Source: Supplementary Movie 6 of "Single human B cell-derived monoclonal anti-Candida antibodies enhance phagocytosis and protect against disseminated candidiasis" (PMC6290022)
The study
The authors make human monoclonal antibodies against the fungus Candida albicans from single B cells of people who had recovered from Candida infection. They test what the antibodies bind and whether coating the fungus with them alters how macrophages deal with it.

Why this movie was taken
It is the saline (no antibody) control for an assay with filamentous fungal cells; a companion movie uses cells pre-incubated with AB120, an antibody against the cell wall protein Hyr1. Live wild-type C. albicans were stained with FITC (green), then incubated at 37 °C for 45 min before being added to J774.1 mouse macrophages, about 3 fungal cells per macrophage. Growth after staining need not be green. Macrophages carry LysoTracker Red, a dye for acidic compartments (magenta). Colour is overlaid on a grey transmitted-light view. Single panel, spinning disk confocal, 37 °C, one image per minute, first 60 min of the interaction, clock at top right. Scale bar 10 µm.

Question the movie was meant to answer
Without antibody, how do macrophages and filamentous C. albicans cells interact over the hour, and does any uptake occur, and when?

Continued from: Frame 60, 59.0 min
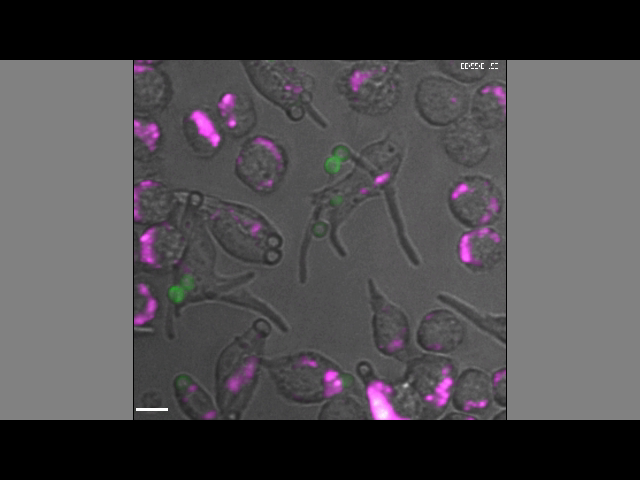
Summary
Without antibody, J774.1 macrophages bind Candida directly, probably through mannan and β-glucan receptors, and advance membrane, presumably actin-driven, along prey that keeps lengthening. One lower-right macrophage appeared to hold a mother and filament at 0 min; LysoTracker covered the mother's position from 4 to 6 min and stayed strong to about 40 min, and from 53 min a long rod emerged from this cell. The clearest uptake was in an upper macrophage: a mother at its margin at 8 min lay inside by 11 to 12 min and crossed to the far pole by 15 min. The left-hand macrophage drew a mother into its outline at 8–11 min. A second right-hand macrophage, which caught the spanning filament, took its mother in at 9–11 min and held it at one pole to the end. The filament's other end projected at 21, 30, 38, 46, 51 and 57 min, each time being covered again by membrane. A lower-left macrophage took up a mother around 17 min and probably a second at 20–22 min, but later exposed a process and a marginal mother. The longest free hypha grew at 0.3–0.5 µm/min, no slower after a macrophage contacted its group at about 46 min and webbed over it from 52 min.

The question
The movie answers this partly. Capture without antibody is clear: macrophages grip, pull and wrap filamentous Candida, but many remain unattached or partly exposed. Uptake probably occurs: two macrophages held prey at 0 min, so it began before filming, and other mothers move inside at 8–12, 15–17 and 20–22 min (frames at 0, 12 and 22 min). Later rods and end bodies (38 and 59 min) show that some captures were incomplete or reversible. Complete closure is unproven because a single optical plane cannot separate internal from overlying prey, and FITC fades with focus and, by more than half, even in an untouched mother. Lack of an acidic ring is not proof of an open phagosome: J774.1 phagosomes with live C. albicans label weakly with LysoTracker (PMC4324242). The AB120 companion, also one field, shows similarly stretched macrophages with bodies at their poles, so any antibody effect needs counts and timing.

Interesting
First, contact rather than attraction seems to start capture of the central group. Macrophages about a cell width away did not approach it for over 40 min; engagement followed hyphal growth into reach. Yet J774.1 cells can home on C. albicans (PMC3305454), so this may be a local or chance result. Confidence is low to moderate, from one group. Tracking many macrophage paths against prey distance would test it.

Second, the strongest lasting LysoTracker signal over prey lies in the lower-right macrophage, which held its filament from the start, while later captures stay almost unlabelled. Early prey may have been shorter and more fully sealed; open phagosomes around hyphae fail to concentrate an acid dye (PMC5897098). Confidence is low. Late dimness elsewhere is no evidence of lysosome damage, because signal falls about as much in prey-free cells and had fallen in the central macrophage before contact. Z-stacks with an outside-only fungal stain and a ratiometric pH dye would separate these.

Third, the spanning filament's macrophage bares its hypha within a minute and re-covers it about every 5–9 min, with 4 µm exposed at first and about 7 µm late. Growth of the held hypha probably drives it through a sleeve that slips. Published actin cuffs on hyphae stayed stable for 90 min (PMC5897098), so this cycling is unlike them. Confidence in the cycling is high, in the mechanism low. LifeAct imaging with actin or myosin inhibitors would test it.

